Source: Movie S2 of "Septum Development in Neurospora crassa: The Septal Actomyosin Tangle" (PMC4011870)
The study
The authors tag actin and other proteins with GFP in living hyphae of the filamentous fungus Neurospora crassa, and use confocal time-lapse imaging to follow when and where each is found as a septum (cross wall) develops.

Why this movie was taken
It is part of the basic description of actin during septation. It shows part of one hypha of a strain expressing Lifeact-GFP (green, a reporter of actin) from the ccg-1 promoter, growing on Vogel's minimal medium with no drug treatment. Single panel, one colour; the related figure was imaged near the cell cortex, and the movie's focal plane is not stated separately. Imaging was by laser scanning confocal microscopy with the inverted agar block method. The paper gives scan intervals of 0.5 to 13 s across its movies; the interval for this one is not stated, and playback is speeded up. No clock or scale bar is seen in the first and last frames. Some frames carry a printed label; CAR means contractile actomyosin ring.

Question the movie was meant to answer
How does the distribution and organisation of actin in this stretch of hypha change over time during septum development?

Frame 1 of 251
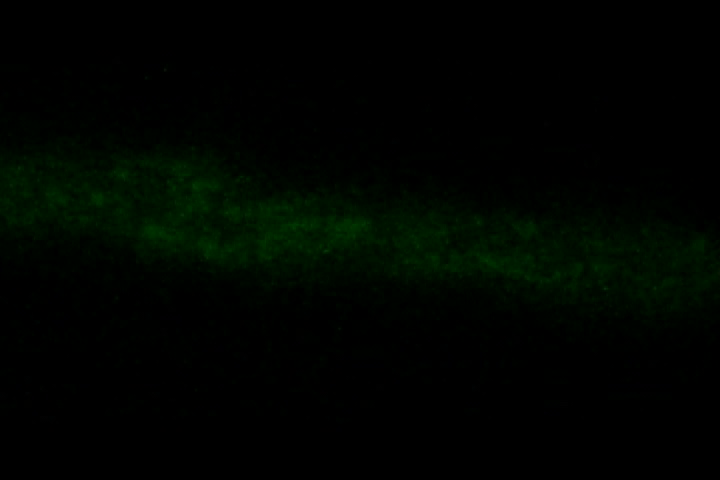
This hypha is a tube of shared, multinucleate cytoplasm that Neurospora partitions with septa, cross walls that usually keep a central pore so that cytoplasm and organelles can still pass. In filamentous fungi generally, a septum starts when formins nucleate actin filaments at a chosen cortical site. Myosin II, filament-stabilising tropomyosin and crosslinkers such as alpha-actinin help gather them into a contractile actomyosin ring (CAR), which draws the plasma membrane inward while chitin and glucan synthases build wall behind it. The movie asks how the filaments get from a dispersed state into that ring. Lifeact-GFP binds filamentous actin but also has a free cytoplasmic pool, so only signal rising above the haze can be read as filaments or patches.

At this point the hypha has no recognisable septation site: Lifeact is weak and spread along the whole stretch, with no transverse band, ring or ingrowing wall. The brighter irregular clumps and short streaks, some running roughly lengthwise, are probably cortical patches or loose cables, though at this low signal noise could account for part of the texture. Actin is therefore not yet visibly concentrated, and whether any of these clumps foreshadows the septum cannot be judged from one frame.

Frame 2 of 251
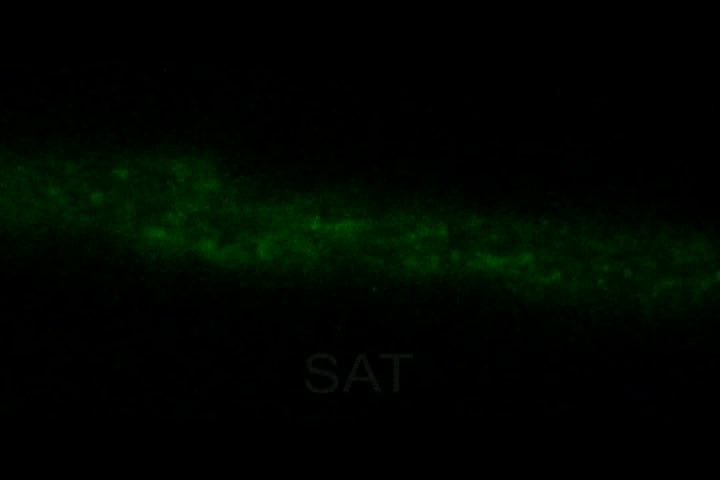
The authors label this stage "SAT", their septal actomyosin tangle, so the hypha is probably already preparing to septate. I would amend the first note: the dispersed actin may itself be the ring's precursor, even though no transverse band marks a site. Several of the brighter Lifeact clumps and lengthwise streaks recur in the same places across both frames, so they are more likely real filament bundles or patches than noise. Lifeact is about a quarter brighter, but the haze rises with the streaks and contrast between them does not improve, so this is not evidence of new assembly.

In other Neurospora hyphae the tangle is a mesh of actin cables and patches that appears at the future septation site several minutes before constriction and coalesces into the CAR (PMC3998894). Probably formin-built cables are being linked by myosin here, which could later pull the mesh together, as node-bound formin and myosin do in fission yeast (PMC5614989). Nothing visibly condenses yet, and Lifeact alone cannot show myosin.

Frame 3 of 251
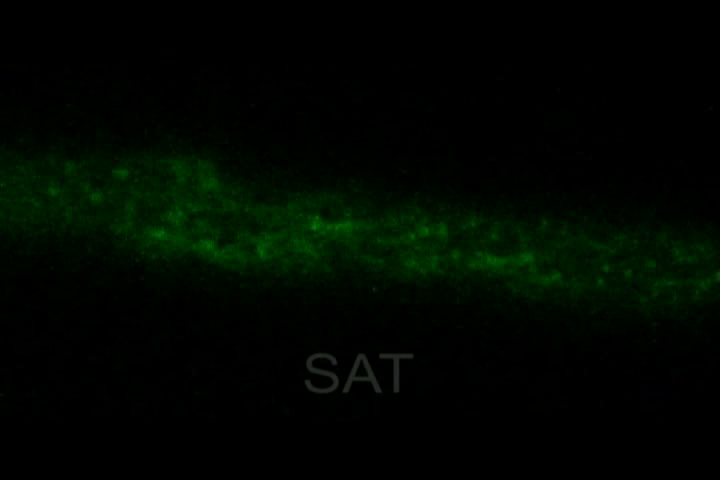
The actin tangle holds its arrangement over this interval. The same Lifeact clumps and lengthwise streaks keep their places and spacing along the hypha, with no transverse band and no drift toward a common site. The filaments look brighter and more distinct, but Lifeact rises by about a fifth along the whole stretch, including the haze between filaments. That uniform gain fits a change in display level, or a focal plane settling onto the cortex, better than assembly of particular cables.

With the mesh easier to see, several streaks look like short cables running roughly along the hypha, with round patches between them. This fits a loosely connected cortical network better than random noise. If myosin is already pulling on these cables, it has not moved them measurably in one frame. That could mean the links do not yet carry enough tension, or simply that the interval is too short to show it.

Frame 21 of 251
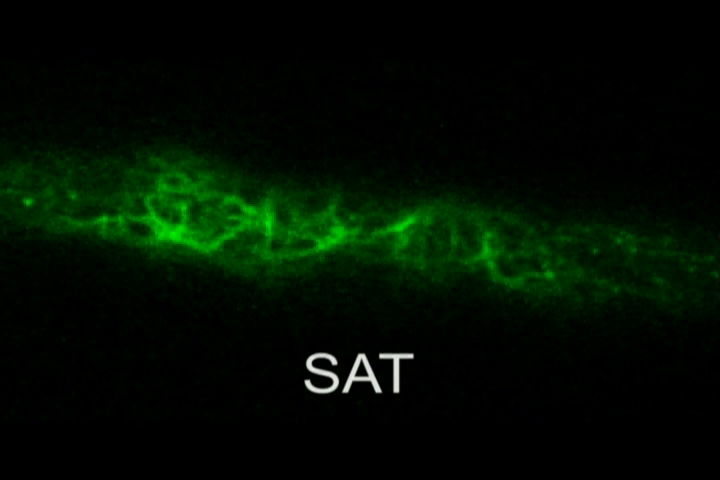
The tangle is coarsening: the fine actin mesh reorganises into fewer, thicker cables that meet at bright nodes around open gaps. After an early rise along the whole hypha, Lifeact holds nearly steady while the first cables take shape, then climbs by about half, most strongly in the brightest cables. Bundling and new polymerisation could both contribute to this later gain, and a small focus shift could sharpen the view.

The cables rearrange quickly. A node in the middle of the thicker stretch extends into a short transverse bar, while a long lengthwise cable farther along the hypha gives way to a shorter, hooked one. Actin is now richest in this thicker stretch and sparser toward both ends, where patches remain. Myosin probably pulls linked cables together, zipping them into bundles, although selective disassembly at the edges could also narrow the zone. The bar might foreshadow the ring, but the network still spans a long stretch and the label still reads SAT.

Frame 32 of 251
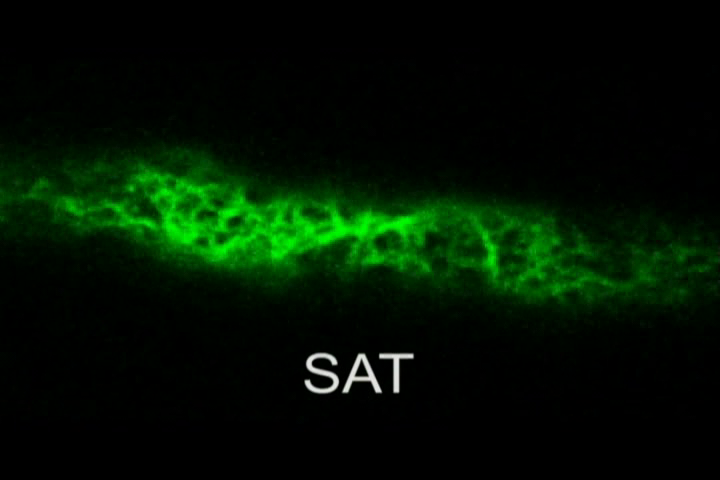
The tangle is now gaining actin and connections: cables subdivide the large open loops of the thicker stretch into a dense mesh with much smaller gaps, and Lifeact rises sharply at the end of the interval while the label stays constant. New cables in former gaps suggest that polymerisation, probably by formins, is outpacing disassembly, although cables moving into the focal plane could add to the gain.

The short transverse bar loses its identity as the surrounding mesh fills in, so my suggestion that it foreshadows the ring is weakened. Next to it, cables merge into a thick, oblique, mostly lengthwise bundle. Farther along, the upright part of the hooked cable strengthens into a persistent transverse strand, and mesh grows around it too. The earlier trend toward fewer cables and a narrower zone has therefore not continued. More crossings would give myosin more filaments to link and pull, but the network has not yet gathered toward one site.

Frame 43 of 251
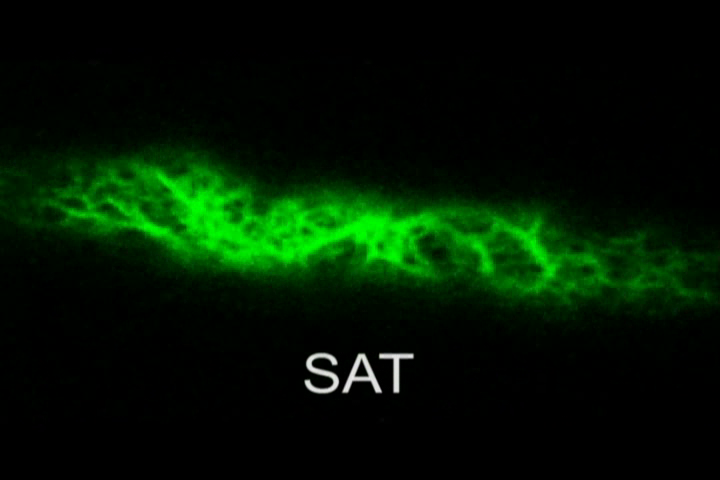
The tangle is shifting from making new mesh to consolidating it: actin cables in the thick stretch merge into a denser mass as many of the small gaps close. At its outer end, a short, ragged row of filaments becomes a straight oblique cable running into this mass, and a second cable along the opposite flank also straightens and thickens. The outer mesh as a whole has begun to slide inward, by about a sixth of the hypha's width, while the middle of the network stays put. Beyond it, Lifeact fades at that end of the hypha. Sliding, straightened cables that converge on a dense core suggest a network under tension, probably from myosin, with loss of filaments at the edge also possible. Crosslinking and continued polymerisation could thicken the bundles too, and very bright signal may hide some remaining gaps.

Farther along, the transverse strand I called persistent shifts slightly toward the core as it shortens and weakens, while a neighbouring one strengthens into a curved, branched cable bounding an open loop. Individual strands therefore turn over or are remodelled, and neither yet marks the septation site. Actin still spans a long stretch, with no ring.

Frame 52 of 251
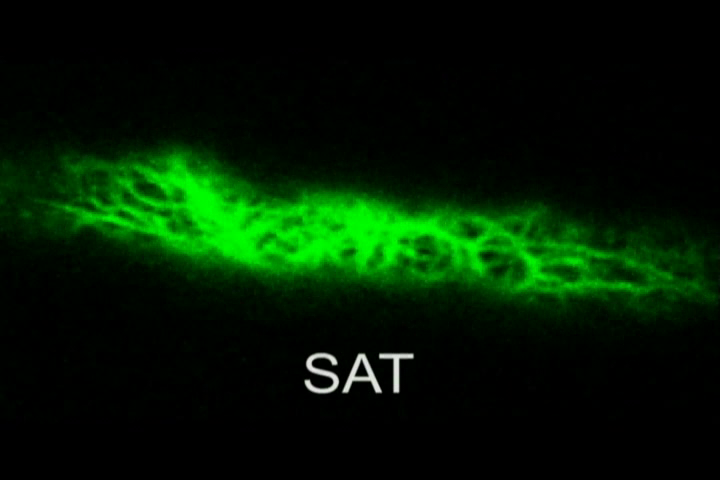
The tangle is now contracting from both ends while actin gathers into its first dense band. Mesh toward the outer end slides inward by about a fifth of the hypha's width, mesh on the far side slides the opposite way by a little less, and the central stretch stays put. Opposed movement cannot come from drift of the hypha, so linked cables are probably being reeled in by myosin, which Lifeact cannot show.

Within this flow, part of the thick stretch compacts into an oblique band running from one flank to the other. On its outer side, gaps open and the remaining cables straighten into a fan converging on the band. The band itself travels inward with the mesh, so it may be actin in transit; it is broad and tilted, and not yet a CAR. Overall Lifeact holds steady and then rises by about a fifth, so assembly or focus may add to the brightening.

Consolidation is not uniform, as my last note implied. On the band's inner side, the thick lengthwise bundle breaks up into finer mesh. Farther along, cables bound rounded loops, and the sparse far end aligns into long lengthwise cables joining the curved cable, perhaps under tension.

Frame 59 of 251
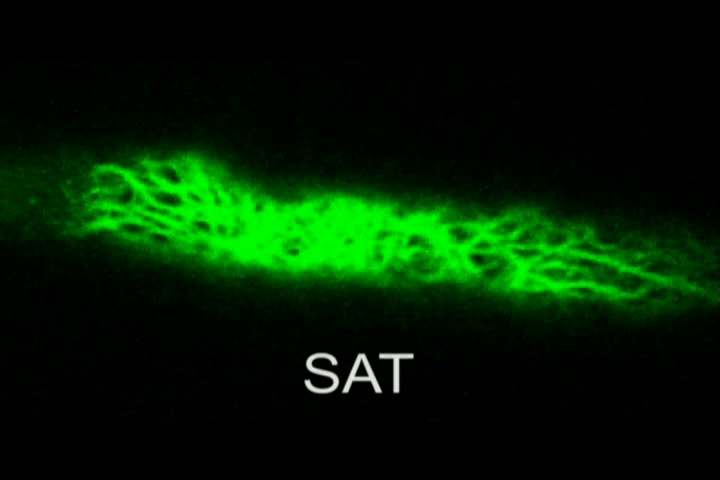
The tangle keeps drawing in from both ends. At the outer end, one open loop keeps its shape while sliding steadily toward the middle of the network, and loops on the far side move the opposite way nearly as far, each by something over a tenth of the hypha's width. The central stretch does not move. The mesh therefore contracts as a linked sheet, with the fastest movement farthest from the middle, as expected if myosin pulls throughout it, although Lifeact cannot show the motor. The outer edge retreats further than the loop, leaving a sharp margin with only faint specks and haze beyond, so filaments there probably also disassemble or compact.

The oblique band I called a candidate septation site is not where actin accumulates: its outer flank opens into parallel cables and small gaps, the rest is carried inward with the mesh, and the central stretch becomes the densest part. Its gaps close there, though near-saturation may hide some. Farther along, lengthwise cables thicken and branch, perhaps as tethers under tension. Actin is converging, but still as a broad tangle rather than a CAR.

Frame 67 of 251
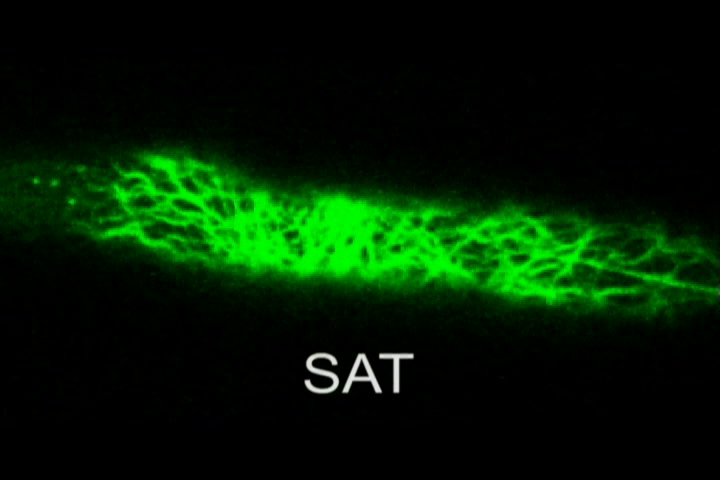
Both ends of the tangle keep hauling inward as its cables resolve into a lighter, more open net. Neighbouring mesh gaps at the outer end keep their arrangement while sliding toward the dense centre by about a fifth of the hypha's width, so this part travels as a linked sheet, probably pulled by myosin. The opposite end still draws in too, about half as far: its branched loops shift toward the centre, although its straight lengthwise cable, because it lies along the direction of travel, hardly seems to move and looks taut. Convergence is therefore two-sided but unequal, and the central stretch stays fixed between the two flows.

The loop I followed earlier opens on its outer side, leaving hooked ends and a trailing flank cable, so filaments are probably also severed or disassembled at the margin. Discrete spots beyond are likely cortical actin patches, possibly endocytic.

In the centre, small gaps reappear in the solid mass, and the densest actin shrinks to a compact patch against one flank. Net disassembly or bundling could do this, although reduced saturation or a focus shift may simply expose mesh already present. No ring has formed.

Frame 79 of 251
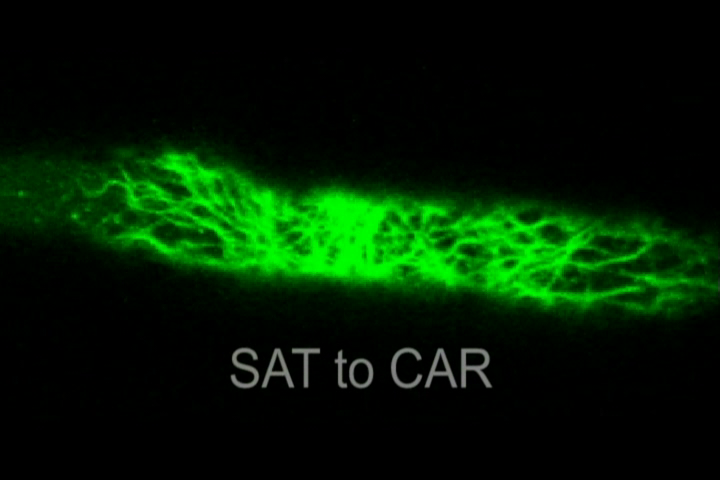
The tangle is condensing into a transverse band: the compact actin patch that sat against one flank now spans the hypha, with a fairly sharp inner edge. This is the best candidate site yet, and the authors now label the stage "SAT to CAR", though the band is still broad and mesh extends on both sides. It lies where the two inward flows meet, and mesh on either side still moves toward it. Beside it, cables radiate from a bright node like a small aster, probably a focus of myosin or crosslinkers gathering filaments.

On the outer side, the net stretches into elongated gaps and lengthwise cables that converge on a second, thinner transverse band. This band is what remains of the earlier oblique one: it has been carried inward and turned upright, because its outer part moves faster. Tension is uneven, though: a wavy cable trails at the margin and looks slack while the mesh behind it moves on. At the opposite end, the straight cable I called taut gives way to branched, curved ones, so it was not a lasting tether. All this happens early; the later stillness is a held image, not an actin pause.

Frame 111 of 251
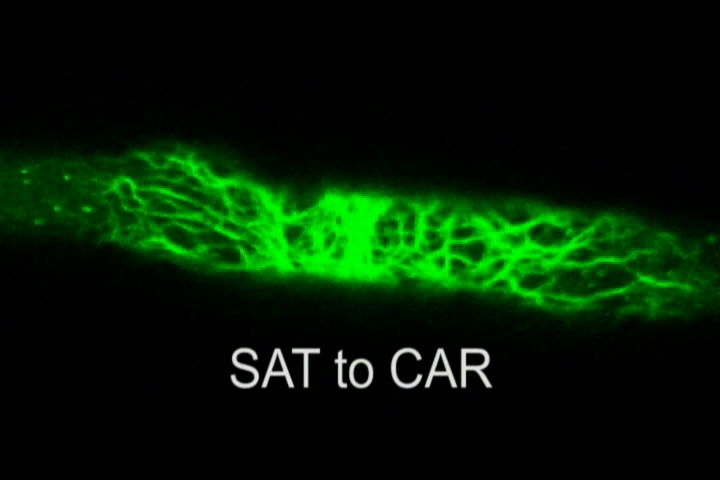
The tangle resumes condensing late in the interval, after the held image, and the central transverse band narrows by about a quarter into a tighter, ring-like belt. Its inner edge stays near the same place while its outer part opens into small gaps, so actin is concentrating toward one plane by compaction, disassembly alongside, or both. The belt is still too broad and too connected to mesh to call a finished CAR.

Mesh on both sides keeps moving toward the belt. On the outer side, the thinner second band sharpens and shifts inward by about a tenth of the hypha's width, with long cables trailing from it, as expected if myosin is hauling a linked net. The margin retreats differently: the trailing tip of the slack, wavy cable disappears abruptly, and what is left moves in only a little, so filament loss there adds to the hauling. Beyond it, discrete spots, probably actin patches, and a few faint strands remain.

On the inner side, the aster is replaced by thicker transverse bars between wider gaps, so it was not a lasting focus. Bundling with net filament loss probably explains this coarsening.

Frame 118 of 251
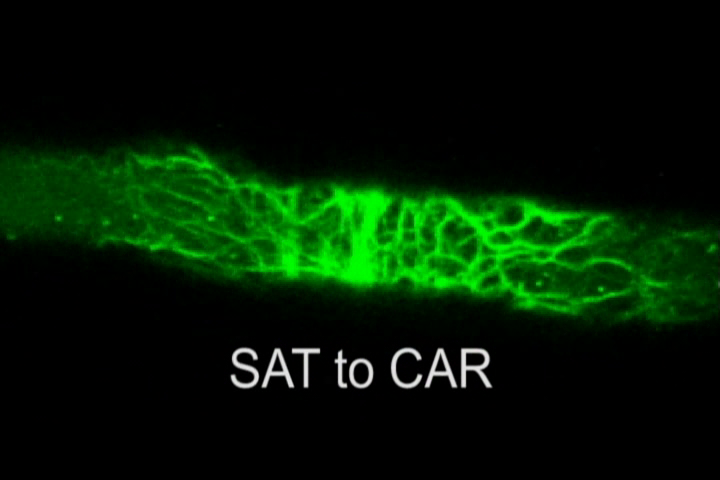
The tangle is now both hauled in and shed around the forming ring. The central belt narrows to roughly half its width as its outer shoulder breaks into separate strands, while its inner edge holds position. Mesh nearest the belt still moves toward it from both sides as fast as before, by about a tenth of the hypha's width, so myosin is probably still pulling. The outermost cables instead thin and fade without keeping up, so disassembly takes over at the margin. Diffuse Lifeact rises in the hypha beyond that margin, as expected if severed filaments, perhaps cut by cofilin, release the probe into the cytoplasmic pool. It does not rise at the opposite end, and a slightly deeper focal plane could give part of the pattern.

The second transverse band keeps travelling toward the belt but thins on the way, leaving a clump at one flank and a V-shaped cable still tied to the belt, perhaps under tension.

On the inner side, mesh resolves into fewer, smoother cables around wider loops, and filaments beyond the last long loop fade. Actin is approaching a CAR, but the belt still has mesh attached on both sides.

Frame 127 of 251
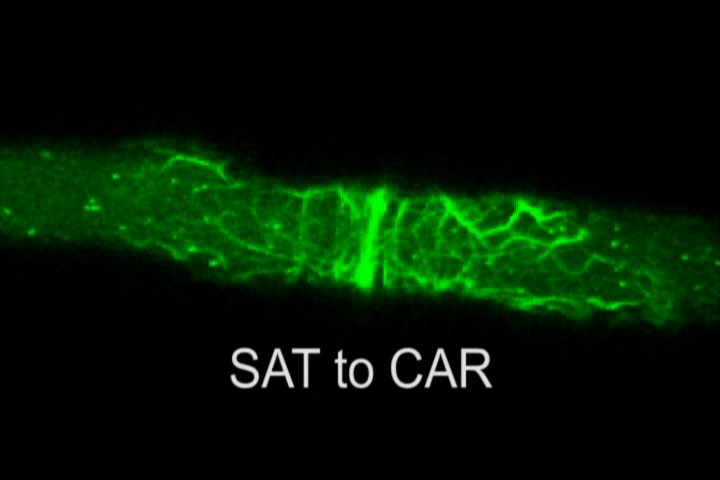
The hypha now has a compact, ring-like actin band: the central belt narrows steadily into a thin, straight, slightly tilted bar reaching both flanks, so it has not visibly constricted. I read it as a nascent CAR, although a few strands still attach and the label remains transitional.

The surrounding tangle is being lost faster than it is gathered. Cables near the ring still move toward it, by roughly a tenth of the hypha's width on the outer side and less on the inner side, but the movement is slowing. Farther out, cables thin to faint arcs and the long inner loop breaks into fragments without being drawn in, so severing and depolymerisation, probably involving cofilin, dominate there. Diffuse Lifeact rises slightly more at the outer end. A deeper focus could contribute to the fading, but the ring stays a bright, continuous bar while its neighbours fade, suggesting selective loss. Crosslinkers and tropomyosin may protect its filaments.

Loss is uneven: a thick, kinked inner cable persists. The V-shaped cable moves closer to the ring but softens into a faint, rounded loop, so it was not a lasting tether. Spots multiply toward both ends, probably actin patches, though some could be cable remnants.

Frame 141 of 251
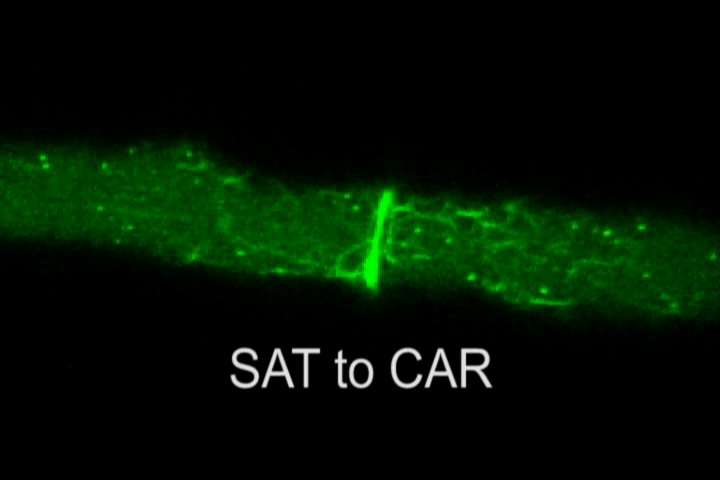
The hypha completes most of the switch from tangle to ring, and most of its remaining filamentous actin now lies in one thin, sharp bar. The bar still reaches both flanks, so this is ring compaction before any visible constriction. A swelling at one flank shrinks as the bar becomes more even, probably because crosslinkers and myosin are packing the filaments.

The rest of the tangle now comes apart in place, as the movement toward the ring dies away early in the interval. The thick, kinked inner cable I noted as persisting thins, breaks into short pieces and is nearly gone, so it was only slower to disassemble. Scattered spots remain among the fragments, either cortical patches or cable remnants.

Some actin may still be recruited, however: the gap between the ring and a beaded strand parallel to it on its inner side closes from both directions. The strand moves toward the ring as it fades, and the ring itself shifts inward by about half its thickness. Tension between the two, probably from myosin, could draw them together, though the final merger is not seen. A small loop still tethers the outer side, so integration is not quite complete.

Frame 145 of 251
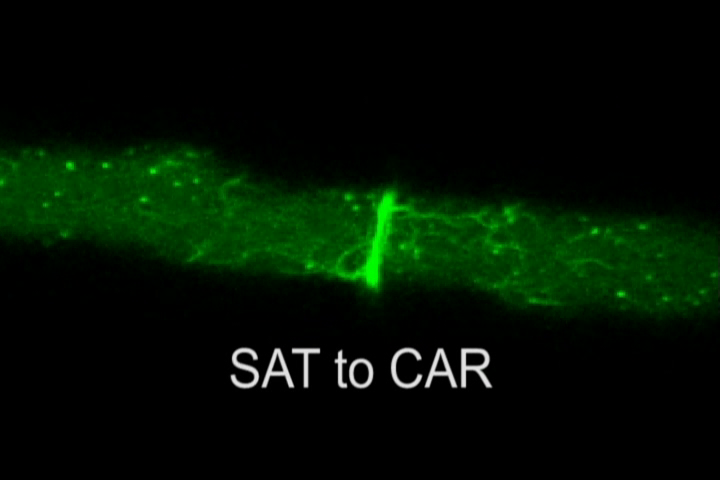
The ring keeps its shape while the last tangle filaments beside it keep remodelling. The nascent CAR still spans both flanks, with no visible constriction. The beaded strand on its inner side loses its hooked end and dims, and what remains lies against the ring's shoulder. This looks like partial incorporation, perhaps by myosin capture, though fading in place beside the bright ring could look similar.

Farther in, disassembly is not the only process, as my last note might suggest. Short, separate pieces along one flank give way to a thin, branched cable that runs almost continuously to the ring, and a faint curved cable appears where only fragments lay. Residual formin activity or end-to-end annealing could produce these, as could cables shifting into focus. Meanwhile, a bright clump at the opposite flank fades.

The small outer loop persists. Toward the outer end, more discrete spots appear in changed positions, favouring dynamic cortical patches, probably endocytic, over static cable remnants.

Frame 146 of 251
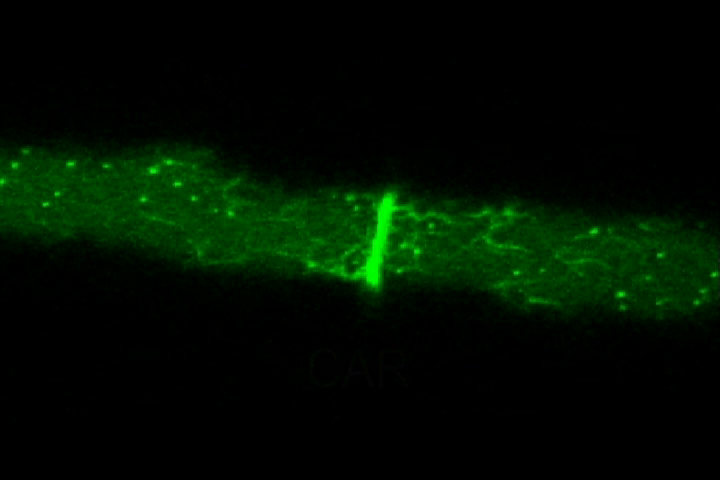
The hypha now has what the authors call a CAR, as their label switches to that stage, but the ring has not begun to constrict: it still reaches both flanks in the same place and at the same tilt. The dim strand on its inner shoulder is no longer separate, and the bar there looks slightly fuller. This supports incorporation, though simple loss of the strand remains possible.

Leftover actin keeps turning over around the stable ring. The outer loop becomes ragged and partly broken, so its attachment is probably being dismantled, while the inner cable stays joined to the ring but bends into a wavy line, suggesting little tension. Thin, faint cables also show farther away on both sides, through new assembly or a small focus shift.

Many spots toward the outer end hold their places while a few appear, which fits cortical patches fixed at the membrane and makes my emphasis on changed positions too strong.

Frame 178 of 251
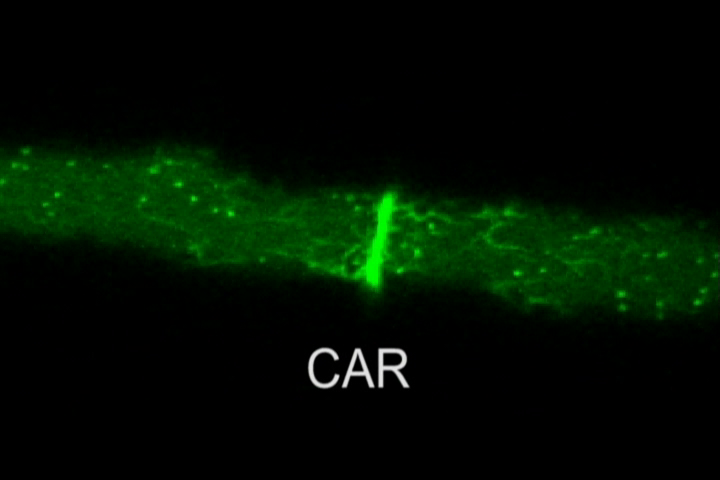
The CAR holds its full width across the hypha, without visible constriction, while the residual actin around it keeps turning over slowly. Almost everything stays identical until the final part of the interval, so this is probably another held image under the new label and says nothing about how long the ring waits.

When the hypha changes again, the wavy inner cable dims and looks less continuous, and a short cable along the opposite flank farther in also fades. Both weaken in place, which fits disassembly rather than being reeled into the ring, although a small focus change could contribute. The outer loop persists beside the ring, so its dismantling, which I inferred last time, is not progressing clearly.

Several spots keep their positions while others brighten, fade or appear toward both ends, as expected for short-lived cortical patches. The ring is far more stable than these structures, probably because crosslinking and membrane anchoring maintain it even if its individual filaments exchange.

